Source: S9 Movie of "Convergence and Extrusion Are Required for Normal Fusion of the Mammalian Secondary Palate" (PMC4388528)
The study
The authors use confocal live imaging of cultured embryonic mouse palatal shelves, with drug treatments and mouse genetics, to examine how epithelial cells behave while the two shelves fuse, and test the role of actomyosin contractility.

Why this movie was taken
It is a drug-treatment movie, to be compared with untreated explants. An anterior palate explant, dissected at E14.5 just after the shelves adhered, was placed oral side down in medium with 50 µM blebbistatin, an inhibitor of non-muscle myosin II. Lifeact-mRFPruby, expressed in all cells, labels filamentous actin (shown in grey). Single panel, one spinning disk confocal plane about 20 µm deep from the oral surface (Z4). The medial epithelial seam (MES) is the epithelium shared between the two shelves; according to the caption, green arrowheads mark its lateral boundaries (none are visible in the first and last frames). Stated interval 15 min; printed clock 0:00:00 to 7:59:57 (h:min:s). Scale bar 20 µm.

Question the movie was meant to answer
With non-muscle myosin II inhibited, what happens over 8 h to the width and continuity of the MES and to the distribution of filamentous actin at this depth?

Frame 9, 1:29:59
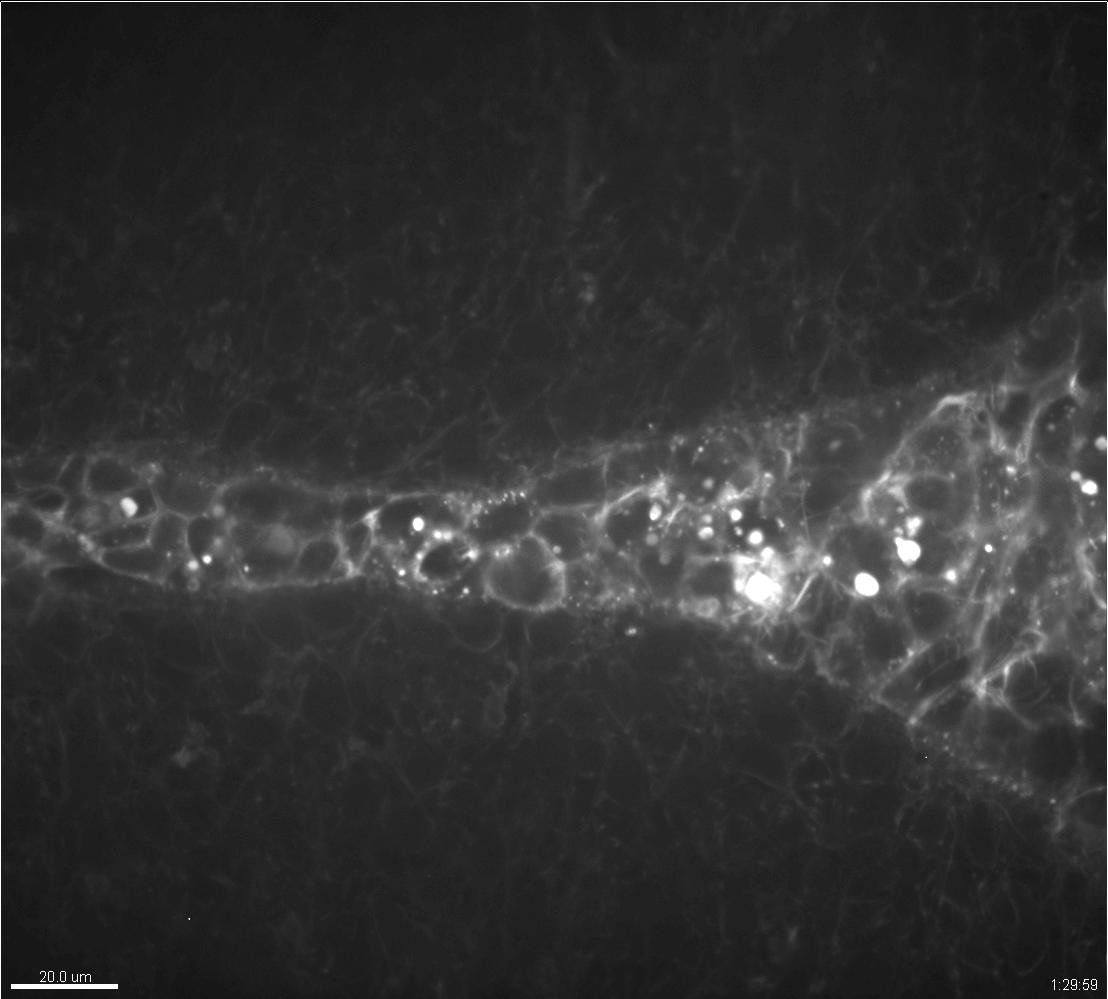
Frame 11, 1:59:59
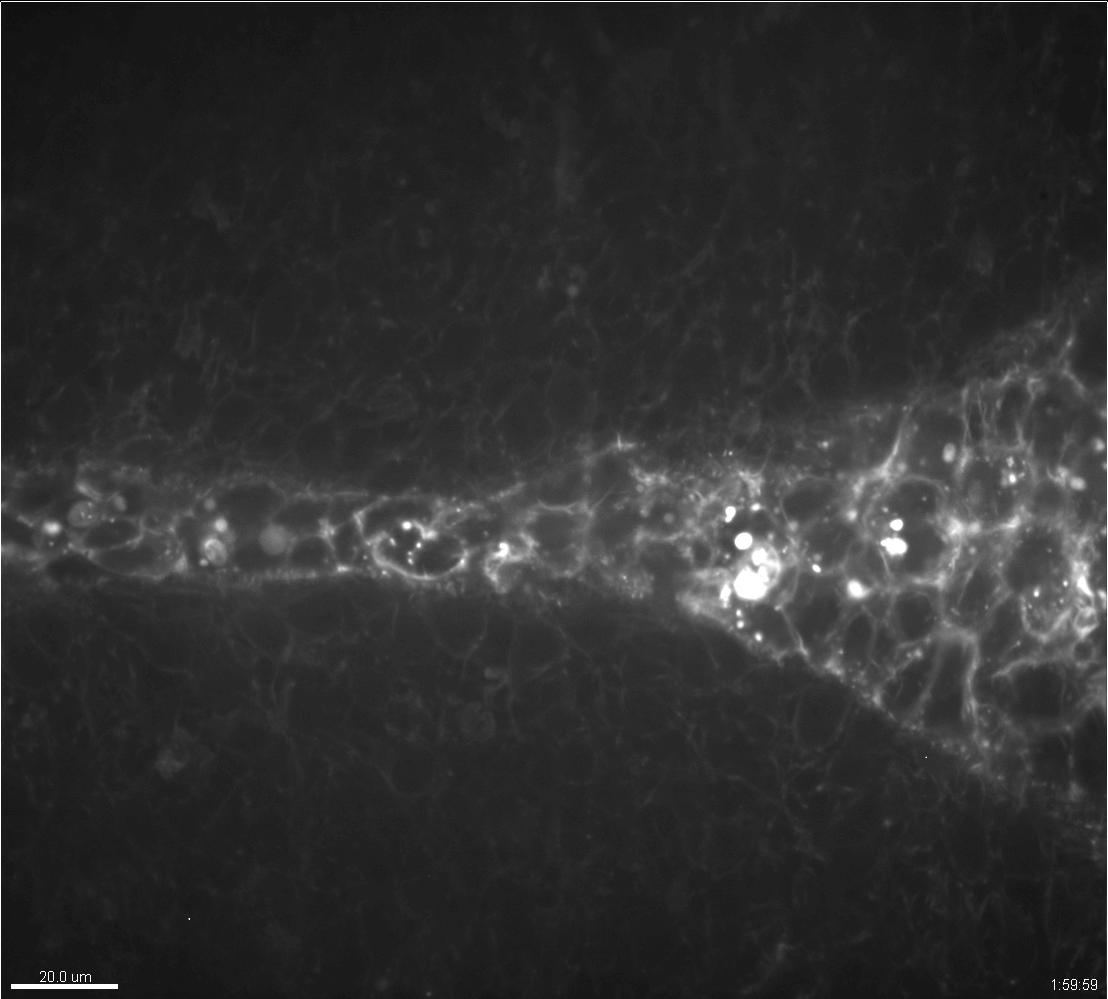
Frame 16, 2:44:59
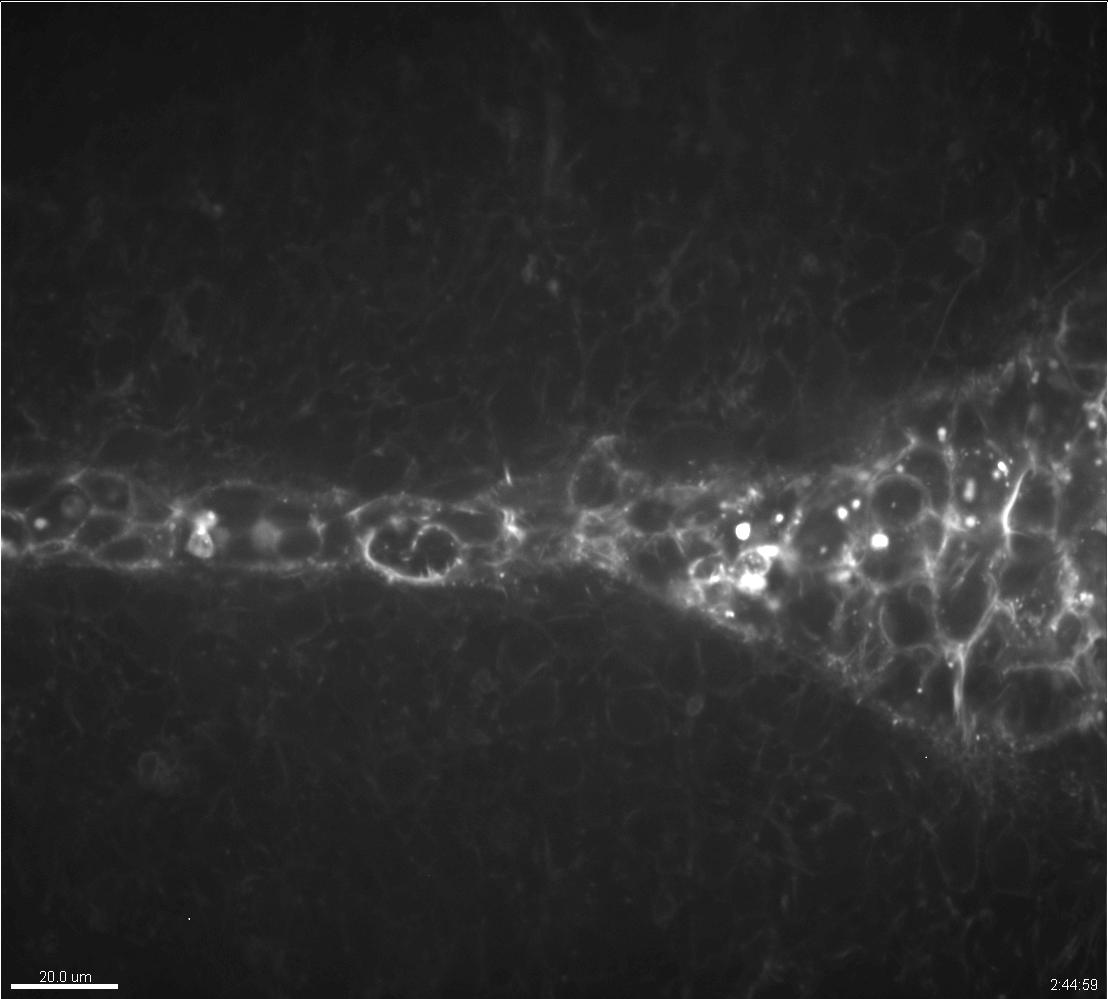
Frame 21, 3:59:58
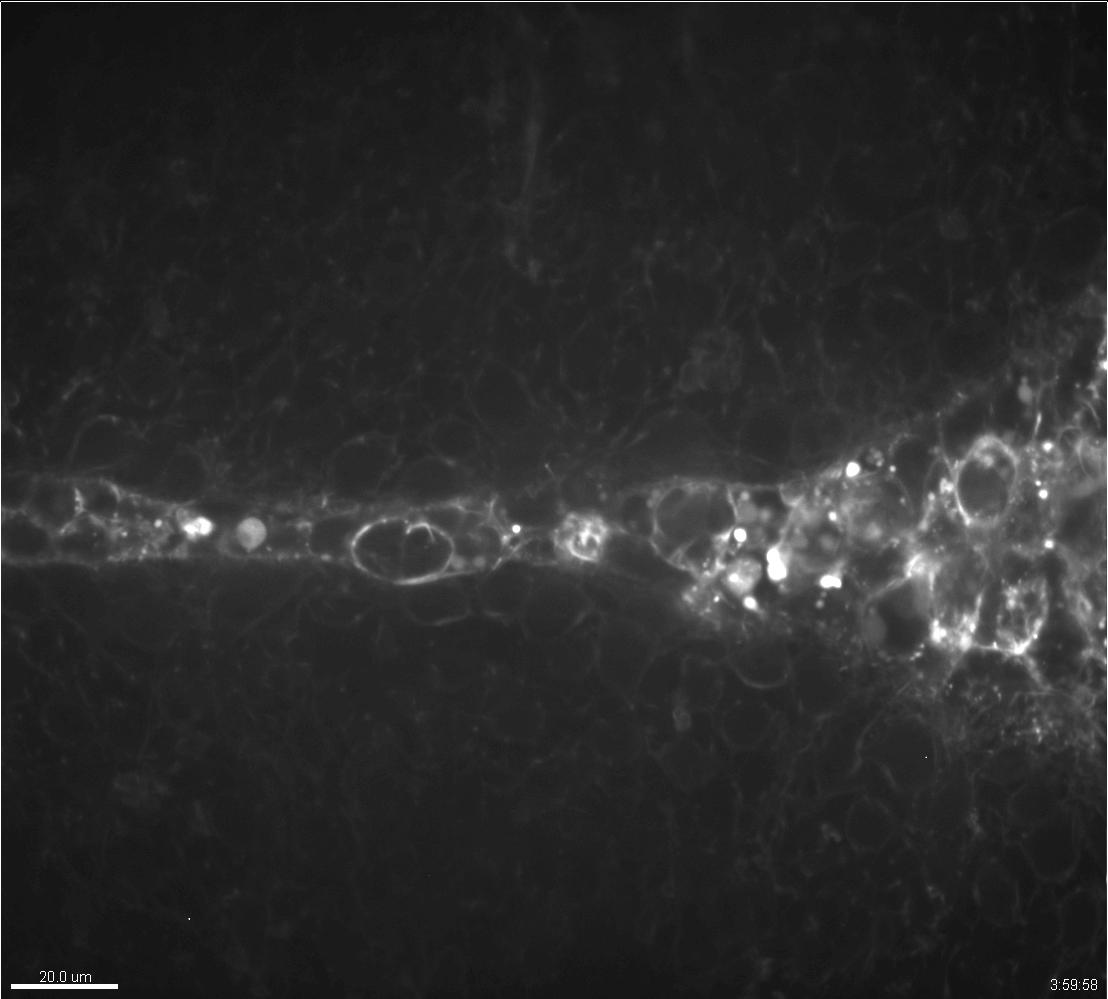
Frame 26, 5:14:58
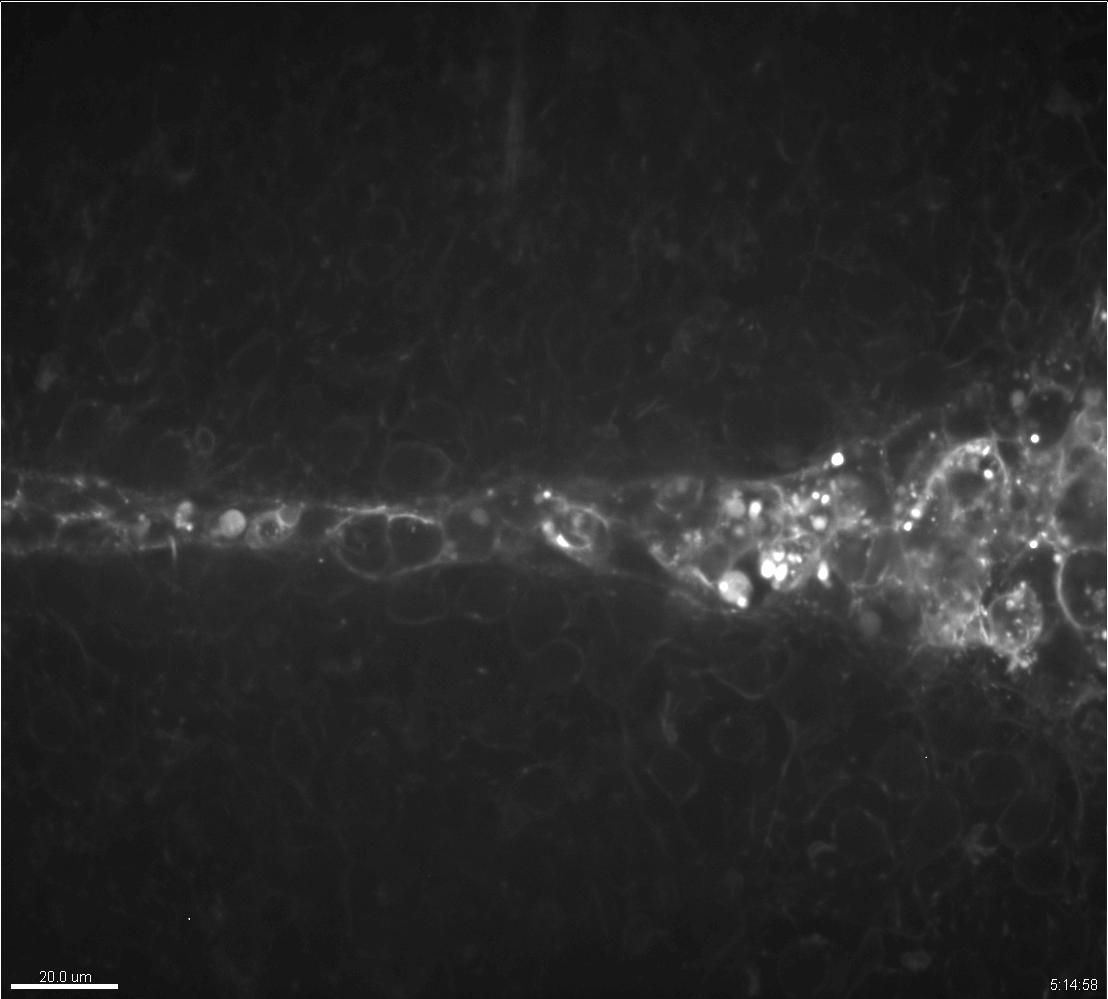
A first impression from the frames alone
A uniform rounded body stays trapped in the thinning seam for about 6.5 h. Seen: a smooth, evenly labelled body a few micrometres across can be followed from about 1:29:59 to the end. It drifts only slightly along the seam while the band around it narrows and smaller bright bodies come and go beside it. Inference: it is probably an apoptotic body or a condensed dead cell that is neither extruded, digested nor fragmented, so contractility could be limiting for expelling debris. It also serves as a depth reference. A body this small staying in one plane argues that local depth drift after 1:29:59 was limited, so slow focus change explains the later thinning poorly. No equally durable landmark spans the first hour, when the fastest thinning occurs, so early thinning remains the part most open to a depth artefact.

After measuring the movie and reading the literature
Round dead-cell-like body persists in palate seam
One smooth round body about 4 micrometres across stays in the drug-treated palate seam for about 6.5 hours; one look-alike in an untreated explant stayed about 4 hours, so a drug effect is not shown, and because the body sharpened only around 3.5 to 4 hours it does not prove that the focal depth was stable before then.

What cannot be tested comes first: there is no death marker, no full Z-stack and only one explant per condition, so cause and depth stay open.

The body is real: one object in one movie. In the narrow part of the blebbistatin-treated seam it can be followed from 1:30 to 8:00, and a separate tracker found it in 25 of 25 unique frames from 11 to 37. It travels about 10 um in the image but only about 1.5-2 um relative to the tissue, and shrinks from about 5 to 3.3 um.

The first reader missed that it changes. Until about 3:30 it is fuzzy with strands; by 4:30 it is a crisp sphere, its edge narrowing from about 6 to 3 px. Mesenchyme and the oval ring do not sharpen at that time, so this is local: the body rounded up, or moved into the plane. A condensing dead cell fits, by inference.

Is it trapped because contractility is blocked? Not shown, not excluded. In DMSO control S10 (Z2) one round body is visible from 1:50 to 6:00, and the longest control spot lasted 5.67 h. Against this, tracks of 4 h or more number 9 of 198 (Z4) and 12 of 336 (Z2) with drug, but 0 of 196 and 3 of 287 in control; at matched depth the longest are 7.25 and 3.83 h. The control is hazier, moves more and is one explant. The blebbistatin Z1, Z2 and Z4 movies are the same explant and are not repeats.

As a depth reference it is limited. The local seam narrows from 20.5 um at 1:30 to 9.7 um at 4:30, mostly while the body's own focus or shape is changing. Once crisp, the seam there does not thin further; it is 12.3 um at the end. So it argues against large local drift after about 4:15, not before. A plane-matching search for drift was uninformative, and late in the movie the ring region fades or blurs while the body stays crisp.

The paper reports the relevant biology: fewer extrusions, lost oronasal displacement, caspase-positive extruding cells; bright bodies appear unremarked in Fig 5O,P. PMC9188751 describes apoptotic bodies in deep, slowly vanishing islands without drug. A precipitate (PMC4886532), a ghost from another plane or successive bodies are unlikely. This is a sound observation of an ordinary kind.

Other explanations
1. NMII inhibition itself prolongs retention of debris (about 15% for this case). For: tracks >=3 h 16/198 and 27/336 with drug vs 5/196 and 9/287 in control; >=4 h 9/198 and 12/336 vs 0/196 and 3/287; paper counts fewer extrusions. Against: control body about 4 h and control spot 5.67 h at Z2; one explant each, hazier and more mobile control, 10 vs 15 min sampling, and control tissue also moves in depth. Test needed: residence time in Z-stacks of several explants; cannot be run here. 2. Living rounded or engulfed cell, or phagosome (about 8%): not testable with Lifeact alone. 3. Different bodies passing through in turn (about 2%): against, continuous position, size and brightness, 25/25 frames. 4. Ghost of a bright body in another plane (about 2%): bright bodies do lie within a few um laterally at Z2 and Z1, but offsets change, Z2 shows a different cell after 5:30, and the Z4 edge is sharp. 5. Fluorescent blebbistatin precipitate (about 3%): possible at 50 uM (PMC4886532), but the body has strands early, shrinks, and has look-alikes in DMSO. Sharpening: movement into focus versus condensation is unresolved; thin membranes beside it are sharp while it is fuzzy, so the change is local.

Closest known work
Nearest: PMC4388528 (source; passages read, figures 5 and 6 viewed): same explant and drug; reports reduced extrusion and lost oronasal displacement; does not follow individual bodies. PMC9188751 (opened at passages): mouse palate live imaging; deep islands show apoptotic bodies and blebbing and slowly disappear; bright signal beside trails is called likely apoptotic debris; same kind of body without drug, no blebbistatin residence times in the passages read. PMC4886532 (opened at passages): blebbistatin precipitates and phototoxicity. PMC7612538, PMC11390485 (not opened; search openings only): dead-cell clearance in other tissues. Left as new: only the time course of one body and its use as a partial depth check.

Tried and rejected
A first spot count suggested an enormous drug effect (at Z4, 33 tracks >=2 h vs 0; at Z2, 230 vs 1). Rejected because its relative threshold favoured the low-haze drug movies (256 vs 23 detections per frame at Z2) and found static specks outside the seam. A seam-restricted, contrast-normalised tracker shrank but did not abolish the difference. Matching S9 frames to Z2/Z1 frames at other times to detect depth drift gave noise-level peaks (0.05-0.08; positive control S11 vs S8 0.12-0.22), so it neither shows nor excludes drift. A seeded body in control S7 was recognisable only in about frames 22-35 and then lost: at matched depth no control body was shown to last as long. The disk fit failed on frames 8 and 21. Tracker spots other than the body were not checked one by one by eye. Checks gave no result.

